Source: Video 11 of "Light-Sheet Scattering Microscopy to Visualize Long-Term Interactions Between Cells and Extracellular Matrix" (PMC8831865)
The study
The authors test label-free light-sheet scattering microscopy (LSSM), which forms images from elastically scattered light, combined with fluorescence, for filming collagen matrices and the cells embedded in them.

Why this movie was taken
It is part of the long-term imaging tests. K562 cells (human chronic myelogenous leukemia line) stably expressing pCasper are embedded in bovine collagen (2 mg/ml) at 37°C. pCasper is a GFP-RFP FRET pair joined by a caspase site (DEVD); its FRET signal drops abruptly on apoptosis or necrosis. Three panels show three example cells (Cell #1 to #3). Grey is presumably LSSM, which shows collagen and can also show cells; red is presumably the FRET signal (colours are not stated in the caption). Each frame is a maximum intensity projection of a stack of 75 slices, 2 µm apart, taken every 5 min. The stated recording is 20 h; the printed clock runs from 00:00:00 to 16:25:00 in the last usable frame. Scale bar 10 µm.

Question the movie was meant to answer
How do the cells, their reporter signal and the surrounding collagen behave during many hours of imaging?

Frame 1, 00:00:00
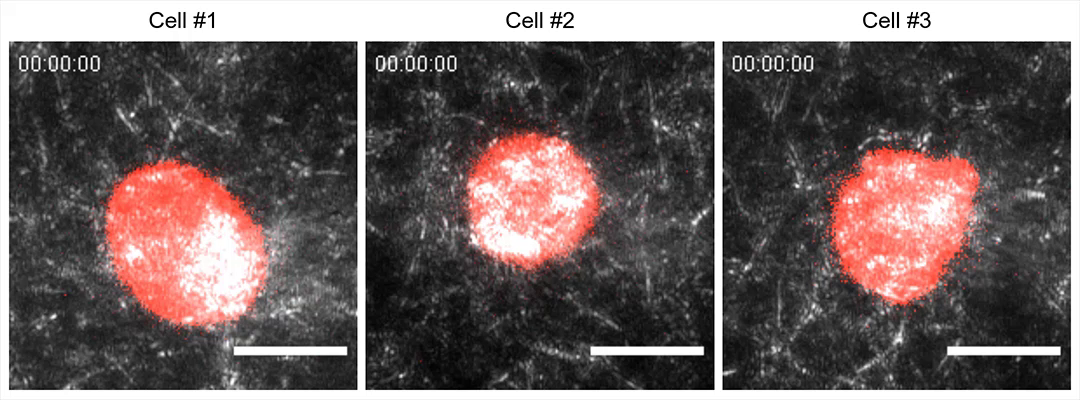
Three K562 leukemia cells sit embedded in a fibrous collagen gel, and all three appear alive as recording starts. K562 cells grow in suspension and generally adhere weakly, so the matrix probably cages them more than it gives them traction. Each cell carries pCasper, a GFP-RFP pair tethered by a DEVD linker. While executioner caspases stay inactive, the linker holds the pair close enough for energy transfer; when caspase-3 cuts it in apoptosis, or the cell dies by necrosis, FRET drops abruptly. The film therefore asks whether the cells survive hours of illumination, and whether they remodel the collagen around them.

What is presumably the FRET signal fills each cell out to its edge, consistent with intact reporter and an unbroken membrane. Cell #2 is round and about 12 µm across, Cell #1 is larger and oval, and Cell #3 pushes out a blunt shoulder, perhaps a bleb or protrusion, which by itself does not indicate death. Inside the cells, strong scattering patches, gathered on one side in Cell #1, probably mark organelle- or granule-rich cytoplasm. The collagen forms a loose network of thin fibrils with no consistent alignment toward the cells, so there is no clear sign of pulling yet.

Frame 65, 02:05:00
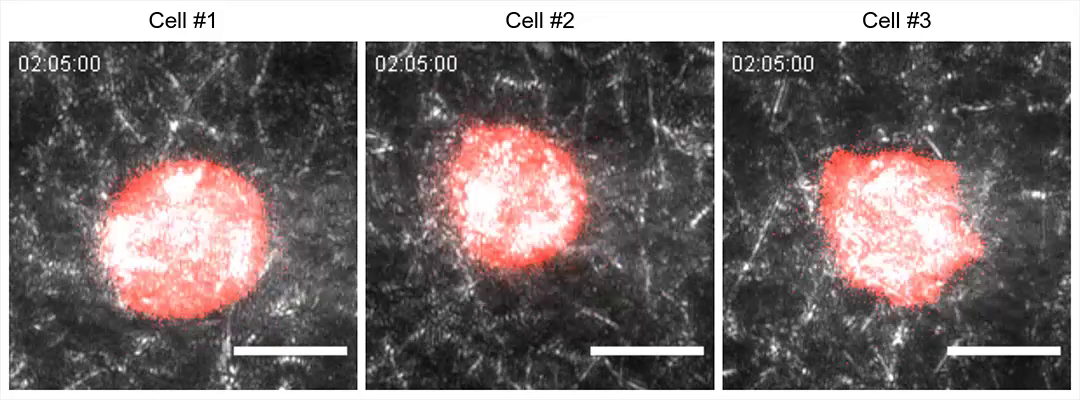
All three cells stay alive and mechanically active, and each already changes shape from one five-minute recording to the next. The presumed FRET signal still fills each one, but its display is close to saturation, so only a large loss, such as full DEVD cleavage or necrosis, would show. The cells look paler because more scattering overlies them. The collagen around them brightens too, by roughly a fifth to a third, which points to the gel or the imaging rather than to reporter loss.

Cell #3 is the most restless. Its initial shoulder disappears, and blunt lobes and corners keep forming at new sites. This turnover suggests a living actomyosin cortex driving blebs or short protrusions, rather than progressive apoptotic fragmentation. Cell #1 switches between round, pear-shaped and angular outlines and ends oval. Cell #2 is mostly round, but it sends out reporter-filled points of 2–3 µm at 01:10 and 02:00, each gone within five minutes, and its body jumps about 3 µm between 01:45 and 01:50.

The scattering-rich patches in Cells #1 and #2 gather, spread and change sides within minutes, so organelles are being rearranged or the whole cell is turning in its pocket; a projection cannot separate these. The recognizable collagen fibrils hold their positions, so this activity has not visibly remodelled the matrix.

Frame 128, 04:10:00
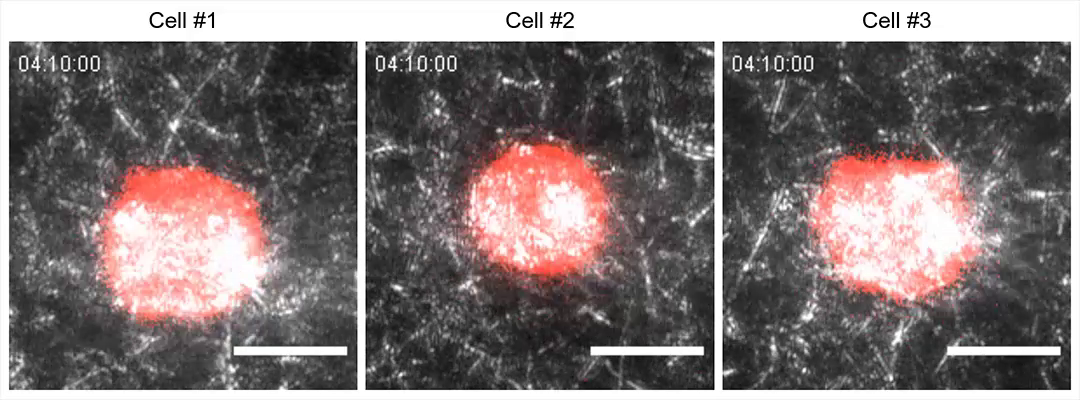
Cell #2 now becomes the most active cell, and its protrusions come and go within single five-minute steps. A thin, knobbed arm of about 3 µm at 02:10 is gone by 02:15. After a nearly round phase at 02:45, two points appear at 03:00, one on another side at 03:05, and tapered extensions at two opposite ends at 03:10, the longer about 4 µm. By 03:15 only a blunt, cornered lobe is left. A broad lobe stands out at 03:25, another on the opposite side at 03:45, and by 04:10 the cell is compact and round again.

These lobes are filled with reporter but scatter little, so they probably hold cytosol while granules and larger organelles stay in the cell body. That fits pressure-driven blebs or lobopod-like protrusions under a contractile cortex, though actin is not labelled. In other cells, a new cortex that assembles and contracts under the bleb membrane can drive retraction (PMC3989058). Full retraction here argues against terminal apoptotic blebbing.

Cell #1 pushes out one point of about 2 µm at 02:20, then alternates between oval, round and angular outlines, ending with a scatter-poor cap. Cell #3 keeps reshaping its edge. Presumed FRET stays strong wherever scattering is low, favouring overlay over bleaching as the cause of the earlier paling. Recognizable fibrils stay put, so the cells gain no clear traction or lasting hold on the matrix.

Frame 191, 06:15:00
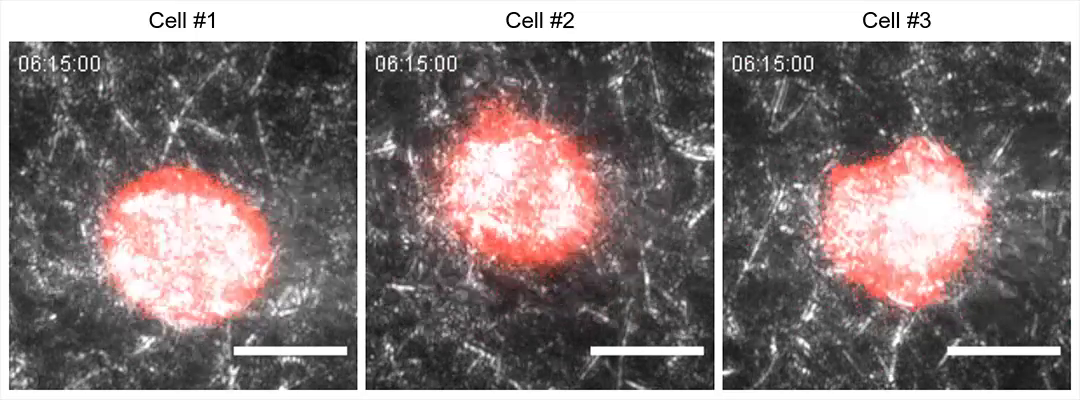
Cell #2 now probes the gel in nearly every direction, with arms that seldom last from one five-minute recording to the next. Points alternate between opposite sides from 04:30 to 04:40. At 04:50 a narrow-necked extension reaches about 6 µm to a bright fibril cluster; it is shorter and broader at 04:55 and gone by 05:00. At 05:20 an arm runs out of the field on the opposite side, at 05:25 another of about 5 µm points elsewhere, and by 05:30 a broad, scatter-poor lobe has formed. A knob at 05:55 is replaced by one on the far side of the cell at 06:00, so the stub at 06:15 is a new protrusion.

The body shifts back and forth by 1–3 µm between recordings without keeping any of it. Narrow necks and knobs fit cytoplasm squeezed through collagen pores, and the changing sites suggest no stable front-rear polarity.

The fibril cluster stays in place after the contact at 04:50. A thin, straight fibril hanging from it is still there at 05:10 but fades from about 05:35 and is barely visible by 06:15. The cell may have loosened or tilted it, though the delay leaves the cause open.

Cell #1 bulges briefly, and Cell #3 keeps making corners. Distant fibrils hold. Presumed FRET persists in all three cells, so none shows the death signal.

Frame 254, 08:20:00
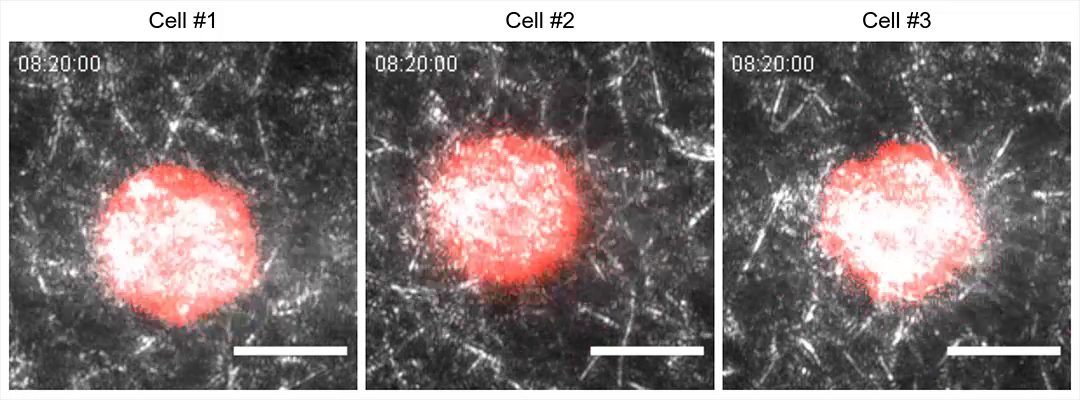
Cell #2 continues to probe without committing to a direction, and it ends the interval with no lasting hold on the gel. A knob of about 4 µm stands out at 06:40, and by 06:55 two pointed protrusions lie on different sides. At 07:05 the cell carries two arms on opposite sides, the longer about 5 µm. A narrow, scatter-poor arm at 07:15 is still at nearly the same site at 07:20, but the cell is round by 07:25, so the similar arm at 07:35 on another side is newly formed and has not swung across. It too is gone by 07:40. After a taper toward a different side at 07:55 and a thin spike at 08:00, the cell is round at 08:20.

Its body hops by 1–4 µm between recordings and repeatedly comes back, so no displacement develops into migration. This fits pressure-driven protrusion with weak adhesion, although brief anchoring remains possible.

Cell #1 forms one point at 06:30, rounds up, turns oval and ends faceted, while Cell #3 keeps replacing its corners. The flank of Cell #3 flashes brighter in single recordings, as at 06:45, which suggests altered scattering more than rearranged fibrils, since recognizable fibrils hold position. Presumed FRET persists in all three, so none shows the death signal.

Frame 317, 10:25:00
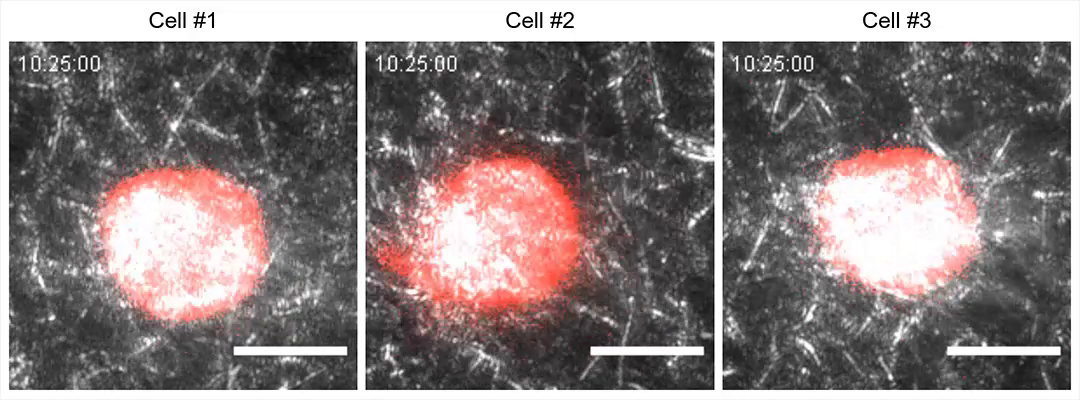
Cell #2 keeps alternating between a tense, round state and short-lived protrusions on changing sides, still without settling on a front. It has an arm at 08:25, one leaving the field at 08:45, and at 09:00 a blunt arm of about 4 µm toward the bright fibril bundle. That front is three-pointed at 09:05 and gone by 09:10. A knobbed arm of about 6 µm at 09:40 is withdrawn by 09:45. At 09:55 the cell extends its longest arm so far, about 7 µm, on nearly the opposite side; it is a stub by 10:00 and gone by 10:05. By 10:20 a tapered arm has formed, and at 10:25 a smaller point lies elsewhere.

The arms contain reporter but little scattering. At 09:40 and 10:25, however, the granule-rich mass gathers on the protruding side of the body, perhaps because cytoplasm flows that way or the cell turns. The body wanders by 2–3 µm, not consistently toward the arms, and the fibril bundle hardly moves, so lasting traction remains unsupported.

Cell #1 briefly becomes pear-shaped with a scatter-poor cap, then faceted. Cell #3 makes corners and, at 09:35, a small lobe before smoothing. Presumed FRET persists in all three, so ten hours of imaging has triggered no visible death signal.

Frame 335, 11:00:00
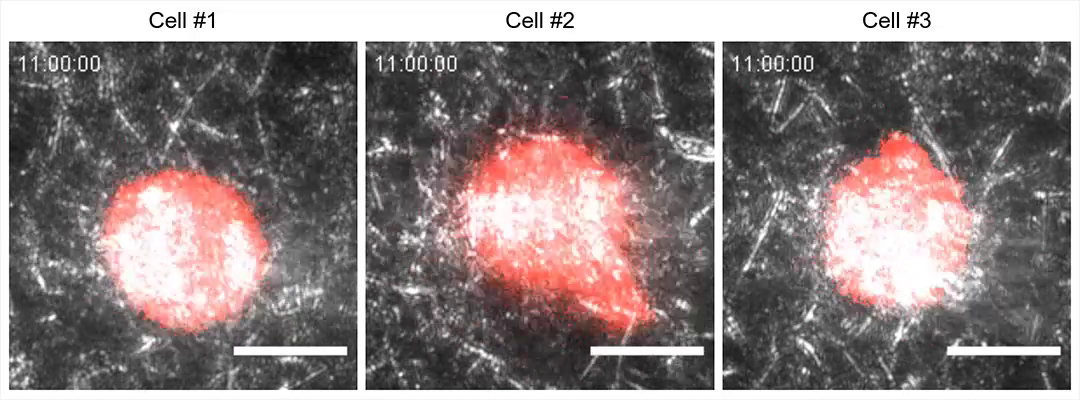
Cell #2 keeps turning its protrusions over within about five minutes, but for a while it favours one side. Its taper is gone by 10:30, a pointed arm stands on another side at 10:35, and by 10:40 only a small lobe on the opposite side remains. The cell is round at 10:45, carries two arms at 10:55, the longer about 6 µm, and has one broad-based arm at 11:00.

Gaining or losing several micrometres between recordings suggests pressure-driven flow under a contractile cortex, though fast actin-driven growth is not excluded. Arms recur on roughly the same side at 10:35, 10:55 and 11:00, perhaps reusing a gel pore or weak cortical site. The body shifts back and forth by 2–4 µm while nearby fibrils largely hold, indicating no sustained migration.

Cell #3 grows a scatter-poor knob beside a fibril, where smaller points had appeared; Cell #1 briefly forms a corner, then rounds. Presumed FRET persists in all three.

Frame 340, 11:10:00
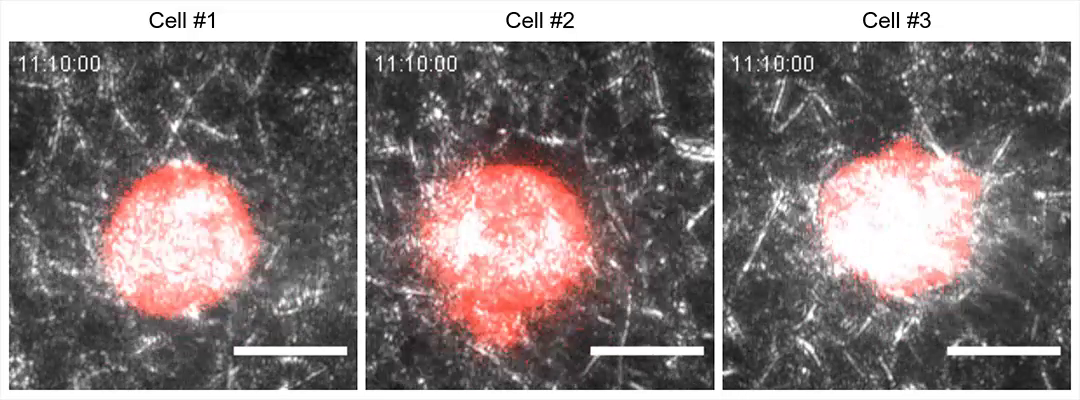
Cell #2 pulls in its large arm within one five-minute step and then pushes out elsewhere, so a recently used site does not become a lasting front. By 11:05 the arm is gone and the cell is nearly round. A scattering-rich band now crosses the body toward the former arm base, perhaps granules lined up as cytoplasm flowed back, although an overlying collagen strand or a turning cell could look similar.

By 11:10 a blunt, scatter-poor lobe of about 3 µm emerges on another side, and the body has shifted about 3 µm since 11:05, away from the old arm site. The fibril at the arm's former tip remains nearly in place, so neither withdrawal nor the shift drags it visibly. This favours cortical contraction and pressure-driven flow with weak attachment.

Cell #3's knob shrinks by 11:05, then a smaller point returns nearby with new corners, while Cell #1 changes only slightly. Presumed FRET persists in all three.

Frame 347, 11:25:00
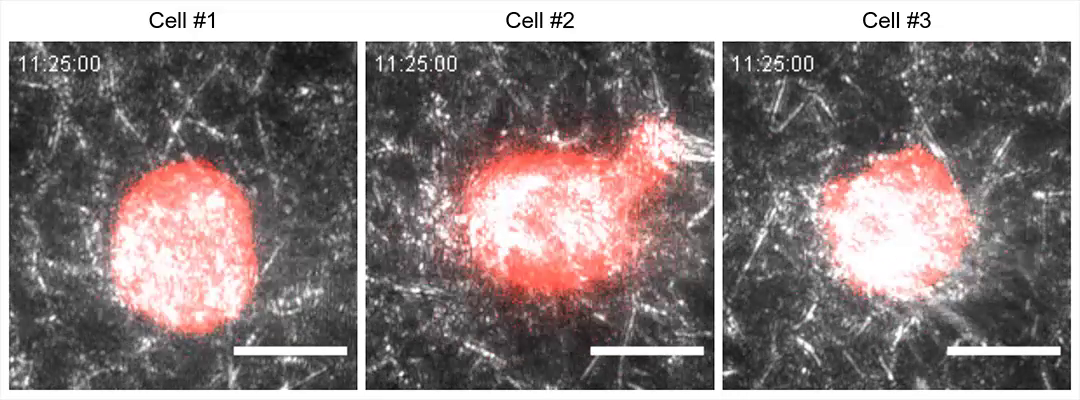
Cell #2 abandons its newest lobe, rounds up, and then throws out a long arm toward the bright fibril bundle, with its body shifting the same way. The lobe shrinks to a taper by 11:15 and is gone by 11:20. By 11:25 an arm of roughly 6 µm ends in a knob at the bundle, and the body is elongated and has moved 4–5 µm since 11:10, mostly in the last five minutes. Cytoplasm was probably forced through a gap in the gel by cortical contraction; whether the arm drew the body after it or both moved with one surge cannot be told at this spacing.

Unlike most earlier arms, this one scatters strongly at its tip, so granules may have entered, although overlapping collagen could look the same. The knob covers the near end of the bundle, whose strands look rearranged around it, making brief attachment or pushing plausible, but one time point cannot show traction.

Cell #1 turns angular and then oval, while Cell #3 smooths before forming a scatter-poor corner. Presumed FRET persists in all three.

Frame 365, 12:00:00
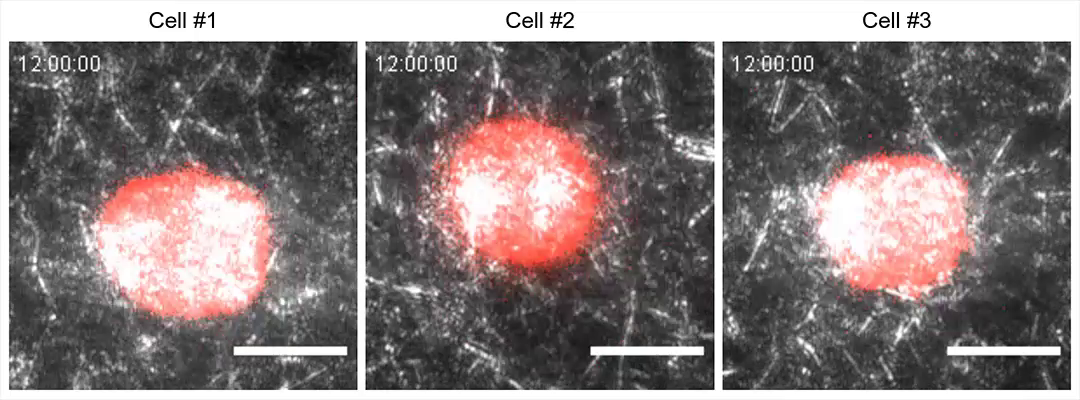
Cell #2 does not hold on to the fibril bundle, yet it stays on that side of its pocket for half an hour and tries several exits there. It pulls in the long arm within five minutes. At 11:30 a thin, reporter-filled, scatter-poor spike points elsewhere. By 11:35 it is replaced by two short points, and by 11:40 by a roughly 6 µm arm. A narrow-necked knob follows on another side at 11:45, then blunt corners at opposite ends at 11:50, and at 11:55 an arm of about 5 µm near the 11:45 site.

By 12:00 the cell is smooth and round, after moving back about 3 µm in one step. The bundle is in its old place by 11:30, looks altered again while arms pass at 11:35–11:40, and is compact by 12:00. Any deformation was therefore elastic and brief, and the body's approach was not the start of migration. Two scattering-rich masses now sit inside a clear rim, perhaps regrouped organelles; early mitotic rounding is possible but unsupported without a chromatin marker.

Cell #1 gradually switches its long axis by about 90°, by reshaping or turning. Cell #3 raises small points, then smooths. Presumed FRET persists in all three.

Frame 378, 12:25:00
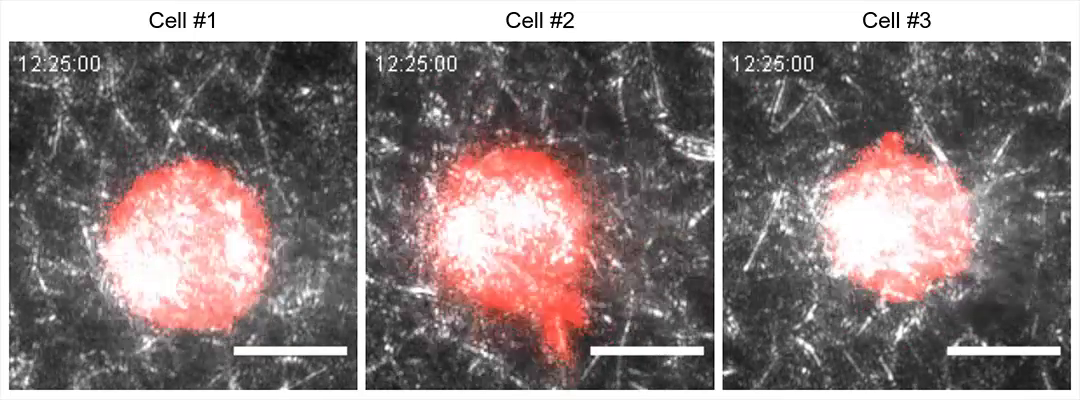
Cell #2 leaves its round state within five minutes and resumes probing, which argues against the mitotic rounding I raised as a possibility at 12:00. A reporter-filled, scatter-poor corner appears at 12:05, lasts through 12:10 and is gone by 12:15, when the two scattering-rich masses have merged into one broad band. They were therefore probably regrouping organelles, or their separation changed as the cell turned.

After a smooth oval phase, the cell pushes out an arm of about 5 µm by 12:25. Its broad base narrows into a spike beside a second short point. Cortical pressure may have squeezed cytosol into neighbouring gel pores while granules mostly stayed in the body. The body has moved about 3 µm toward this side since 12:00, roughly half of it before the arm appeared, so pulling by the arm can explain at most part of the shift.

Cell #1 rounds up, while Cell #3 adds a small, scatter-poor knob near an earlier protrusion site. Recognizable fibrils hold position, and presumed FRET persists in all three.

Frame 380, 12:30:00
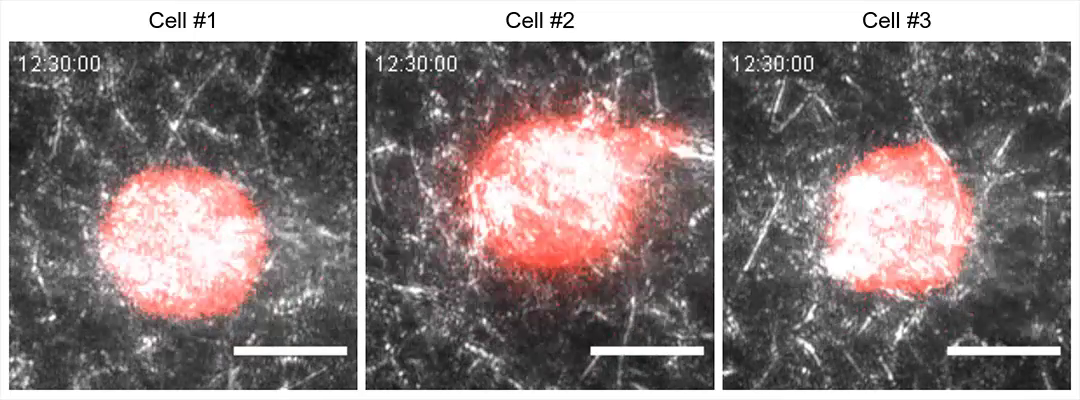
Cell #2 reverses direction within five minutes, withdrawing its double-pointed arm and returning to the fibril bundle it left after 11:25. A tapered, reporter-filled arm of about 5 µm now reaches the bundle, while the body has shifted roughly 5–6 µm away from the old arm site, its largest single-step move so far. The scattering-rich mass lies toward the new arm, and a scatter-poor cap faces the abandoned side, so cortical contraction probably drove cytoplasm and organelles forward together, though a turning cell could look similar.

The bundle's strands look rearranged around the arm tip, as at 11:25, so the cell may be reusing a wide pore or gripping collagen there. Pushing and overlap in projection remain possible, and one time point cannot show traction.

Cell #3 loses its knob and forms a corner beside a neighbouring fibril, while Cell #1 flattens slightly and its scattering patches spread out. Presumed FRET persists in all three.

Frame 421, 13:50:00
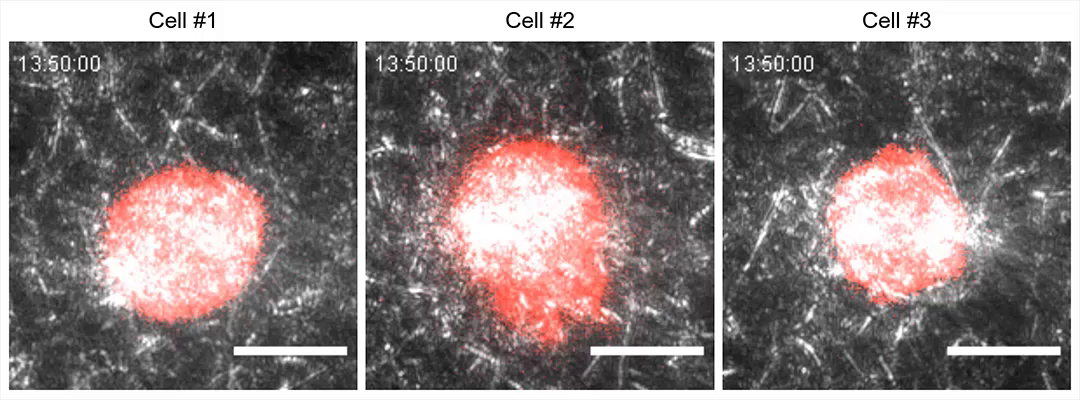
Cell #2 again lets go of the fibril bundle, so the contact at 12:30 was another brief probe, and it then tries many sides in turn. A short arm points elsewhere at 12:35, and the cell is round by 12:40. It has a pointed arm at 12:55, two protrusions on the opposite side at 13:05 and a knobbed arm at 13:10, which is a stub by 13:20, and the cell is smooth again by 13:35. By 13:50 a broad, two-pointed lobe extends about 5 µm away from the bundle. The rear edge has advanced about 1.5 µm the same way, while the granule-rich mass stays in the body. Cytosol was probably squeezed into two neighbouring gel pores; the bundle is compact and back in place.

Beside Cell #3, the fan of fibrils on its scattering-rich flank looks bright at 13:20 and 13:50 but fades between. The fibrils themselves stay within about 0.1 µm, so the flashes are better explained by scattering from the cell than by pulling on collagen.

Cell #1 turns angular, rounds, then becomes oval. Presumed FRET persists in all three.

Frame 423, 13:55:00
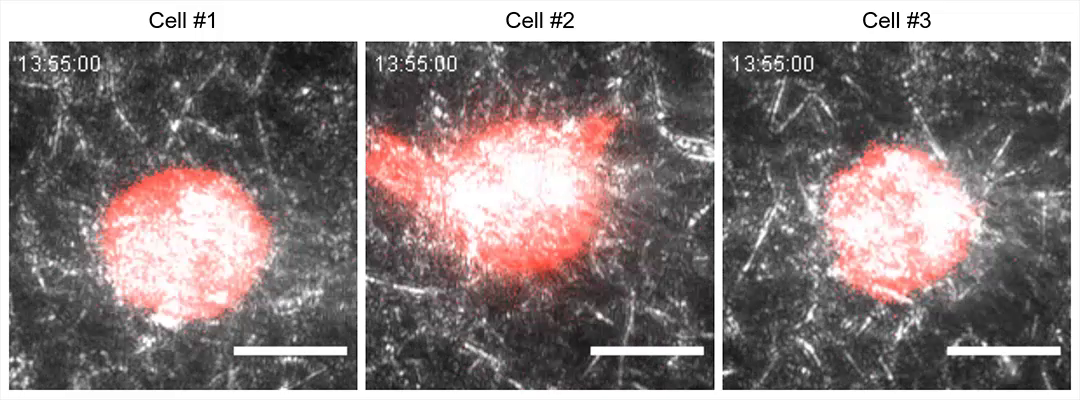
Cell #2 drops its two-pointed lobe within five minutes and pushes out a thick arm in another direction, so even a broad, branched lobe does not become a stable front. The new reporter-filled arm leaves the field after 5–6 µm, so its tip is unseen; a neighbouring cell entering there is possible, but the signal is continuous with the body through a scattering-rich neck. A knob of about 3 µm also points toward the fibril bundle, which stays in place.

The body widens toward the arm, and its granule-rich mass stretches to the arm's base, leaving a smooth, scatter-poor cap where the lobe was. Cortical contraction there probably drove cytoplasm into two new outlets, although pulling by the arm cannot be excluded.

Cell #3 bulges about 1.5 µm into its bright flank, while the neighbouring fibrils keep their positions, so the bulge displaces little collagen. Cell #1 rounds slightly as its granules redistribute. Presumed FRET persists in all three.

